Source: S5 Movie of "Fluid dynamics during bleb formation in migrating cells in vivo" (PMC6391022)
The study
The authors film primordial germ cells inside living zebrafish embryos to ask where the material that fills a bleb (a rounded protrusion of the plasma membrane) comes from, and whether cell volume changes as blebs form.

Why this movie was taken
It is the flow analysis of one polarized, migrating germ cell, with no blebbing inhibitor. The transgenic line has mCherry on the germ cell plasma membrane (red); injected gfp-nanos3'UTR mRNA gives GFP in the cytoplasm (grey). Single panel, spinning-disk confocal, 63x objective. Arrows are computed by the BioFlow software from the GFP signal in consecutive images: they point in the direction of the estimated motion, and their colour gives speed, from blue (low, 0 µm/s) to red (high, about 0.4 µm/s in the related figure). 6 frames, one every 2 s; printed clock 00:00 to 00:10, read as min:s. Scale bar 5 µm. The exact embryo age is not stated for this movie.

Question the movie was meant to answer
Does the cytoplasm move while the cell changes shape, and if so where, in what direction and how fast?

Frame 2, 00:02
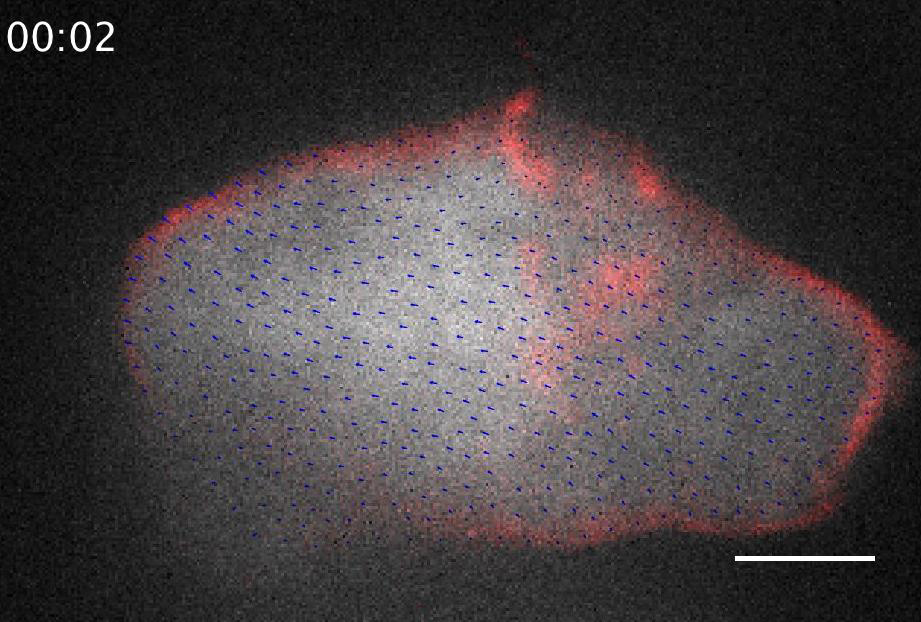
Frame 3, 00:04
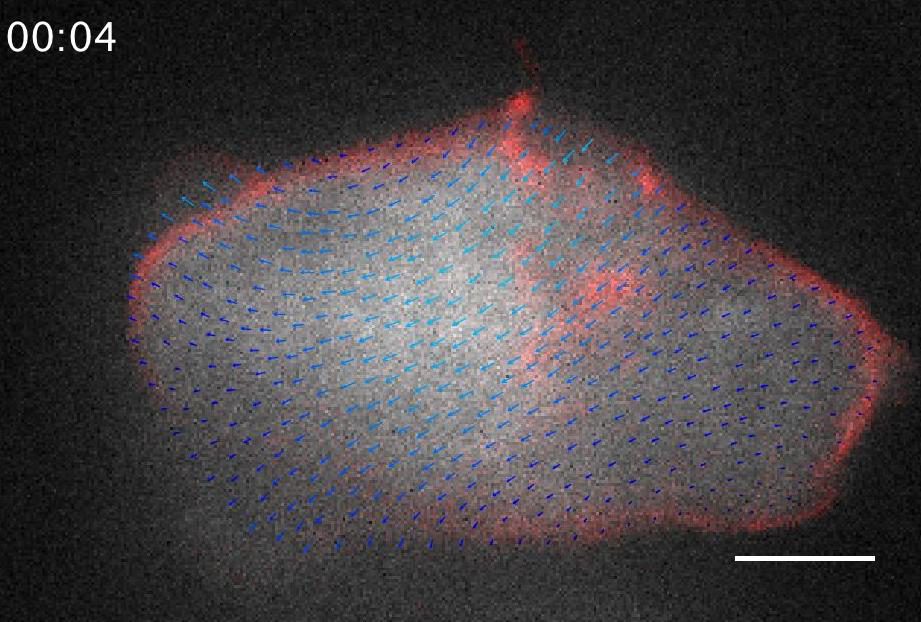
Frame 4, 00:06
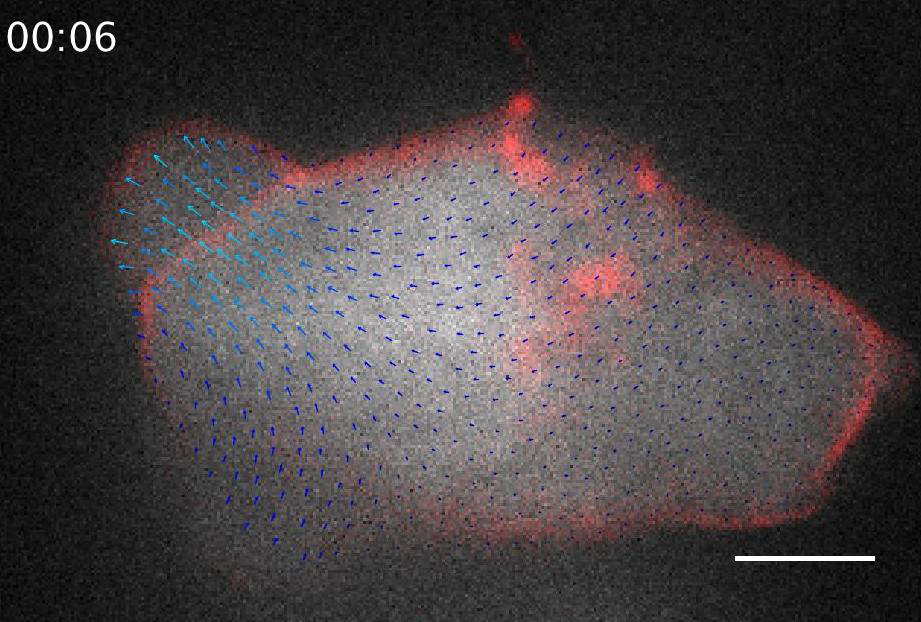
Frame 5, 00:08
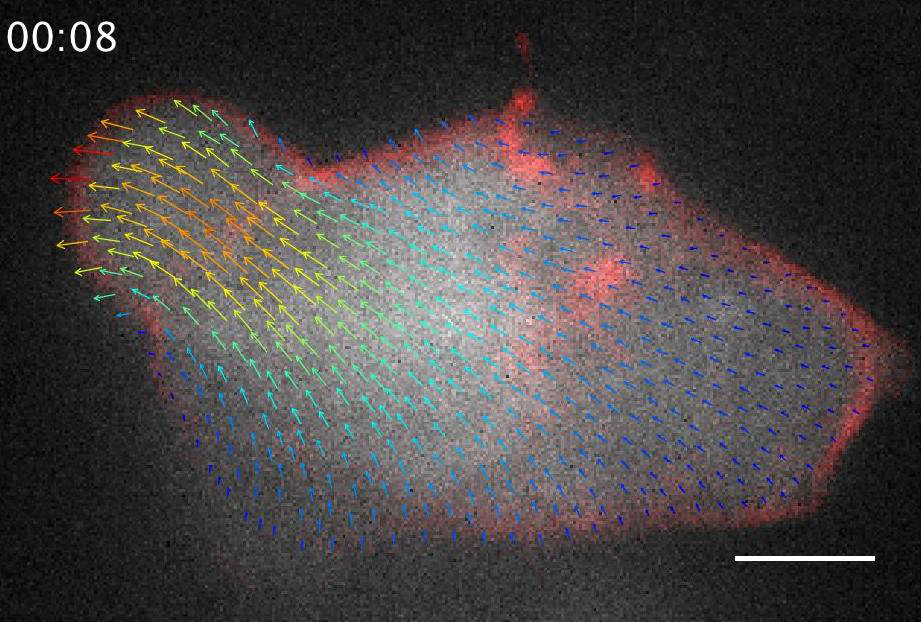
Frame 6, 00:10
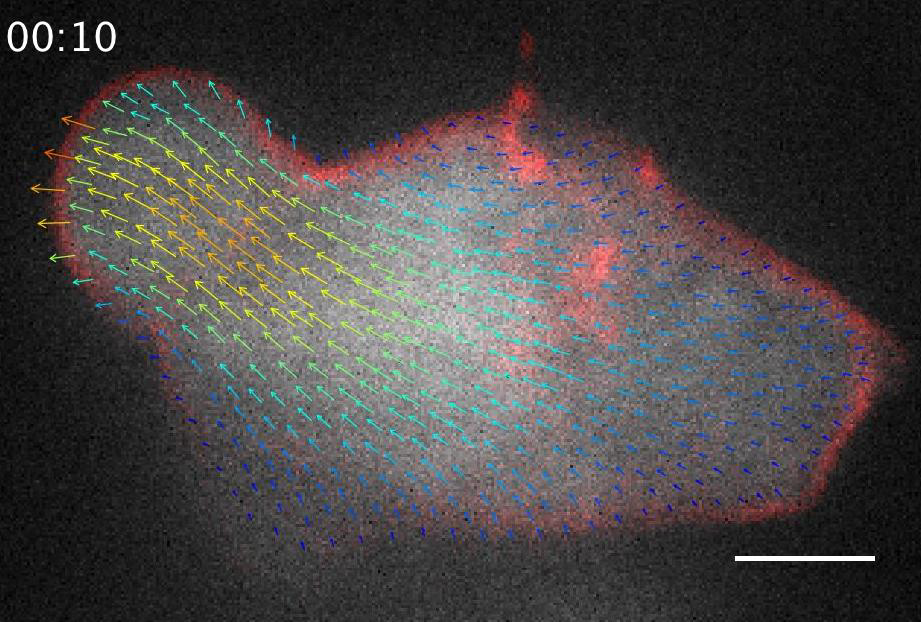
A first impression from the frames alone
An mCherry line at the bleb base moves inward, then leaves a neck patch that does not follow the cytoplasm crossing it. Seen: when the bleb opens, a bright mCherry line remains where the margin was. It moves inward, is still continuous at 00:06, and by 00:08 is reduced to a patch mid-neck. The patch is fainter at 00:10 and lies at about the same place or slightly deeper, although outward arrows around it read about 0.3 µm/s, which would carry a free object about 0.6 µm outward in 2 s. Inference: the material is probably held by something that does not flow, such as a leftover cortex sheet with attached membrane or a membrane fold pinned at the base. Known: in these germ cells actin flows away from a forming bleb, and membrane invaginations occur at bleb bases in other cells. A membrane-marked septum that breaks from its middle during bleb filling is not explained by the background.

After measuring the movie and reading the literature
Membrane traces stay at a bleb's base
In two zebrafish germ cells, a line of membrane marker stayed where the cell edge had been when a bleb pushed out, and in two of four blebs it left spots that did not move as fast or as far as the estimated cytoplasmic flow.

Three tests the mechanism needs cannot be run here: depth, an actin label, and a free tracer. What follows is what two movies (2 cells, 4 blebs) can show.

A bleb forms when plasma membrane lifts off the cortex and cytoplasm flows in. In all 4 blebs some membrane marker stays at the old edge at first. In S5 its position across the neck goes from -1.14 to -0.64, 0.04, 0.29 and 0.61 µm, always inward, while the bleb's GFP edge advances by over 4 µm. The signal stays above the cell-interior null, although arrows hide most of the neck in the last two frames. The same inward shift is measurable in two S6 blebs, 1.3 µm and about 0.8 µm. One detail fails: the S5 line thins at its flanks and the middle is the last bright part.

The claim that the residue ignores the flow is narrower. It holds in 2 of 4 blebs. In S5 it rests on one frame interval. In S6 bleb 2, two spots move roughly 0.2-0.4 µm in 10 s where arrows predict at least 1-1.6 µm. Later they drift at about the slow arrow speed, so they are not permanently fixed. S6 bleb 1 loses its line within seconds, and the left line of bleb 3 fades without lasting spots. The arrows are also an imperfect ruler: at 00:06 they read about 0.1 µm/s while the bleb edge then advances about 0.6 µm/s.

I favour membrane retained as folds or tubules beside retracting cortex (about 55%). The S6 spots are nearly as sharp as in-focus membrane and outlast the visible notch. Actin flows away from blebs in these cells. The cortex link is inference. The main rival (about 33%) is that the bleb opens outside the focal plane, so the line is the intact margin and then the neck crease; the dim early bleb, the straight chord and the transient bleb 1 line favour it.

The source shows the line in Figs 2A and 3A without comment; Fig 1 and S3 Fig do not address it. The nearest opened paper, PMC13213987, reports tubular invaginations with residual cortex at bleb bases in cultured cells. What remains new is the germ-cell case, its origin from the old edge and its mismatch with estimated flow, provisionally, because PMC5939956 could not be opened. A fast z-stack with membrane and Lifeact would decide.

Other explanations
1. Optical section: the bleb opens above or below the plane; the line is first the intact margin, then the neck crease seen edge-on. About 33% as the whole explanation for the line, and a likely contributor early on. For: bleb dim at 00:04 (GFP 0.42 of inside); near-straight chord between the notches at 00:06; S6 bleb 3 blurred, its line extends a surface notch; S6 bleb 1 line vanishes as the bleb fills. Against: GFP outside the line about 0.7 of inside at 00:06 while the line is sharp; in-focus width and persistence of S6 bleb 2 spots. Needs a z-stack, which cannot be run here.
2. Ordinary internal vesicles or the red perinuclear structure: about 10%. S6 bleb 2 spots later sit near that structure, but arise on the line frame by frame.
3. Arrow colour or noise: about 2%, excluded by null windows in S5.
4. Drift: unlikely; the line moves opposite to the bleb edge. The registration is itself arrow-affected.
5. A sealed septum: not supported; GFP lies on both sides.

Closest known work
Nearest opened: PMC13213987 (PNAS 2026). Same: discontinuous plasma-membrane signal at the base of expanding blebs, shown by correlative electron microscopy to be inward tubules continuous with the plasma membrane, next to residual cortex, sometimes fragmenting and being internalized. Differs: cultured cells; described as formed de novo; germ cells only as background in the passages read; no comparison with measured cytoplasmic flow in those passages.
PMC7588466, opened by passages: same cells, actin flows away from the bleb while cytoplasm flows in; no membrane line in the passages read.
PMC8260996, opened by passages: actin brushes at bleb bases and front membrane invaginations in these cells.
PMC9337749, opened by passages: review of unfolding invaginations.
PMC5939956 (Goudarzi 2017): not in the open collection; may contain this.
PMC12699424: abstract only, old cortex is left and degraded as new cortex forms.
Left as new: the germ-cell example, its origin from the continuous old edge, and its mismatch with estimated flow.

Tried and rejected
Arrow colour as the source (three masks, 200 null windows per frame). Breaking from the middle (middle brightest at 00:08). A sealed septum (GFP on both sides). Surface renderings as tests. First S6 mask left holes, redone. S6 bleb 1 could not be quantified: its null windows reached 52-61, apparently by overlapping bright membrane, so only the visible line is counted. Spot A after about 00:42 (noise level) and spot B from frame 23 (tracker at window edge) dropped. Upper-neck profile at 00:10 in a check unreliable because of masking. No red object known to be free was found to serve as a positive control for following the arrows.

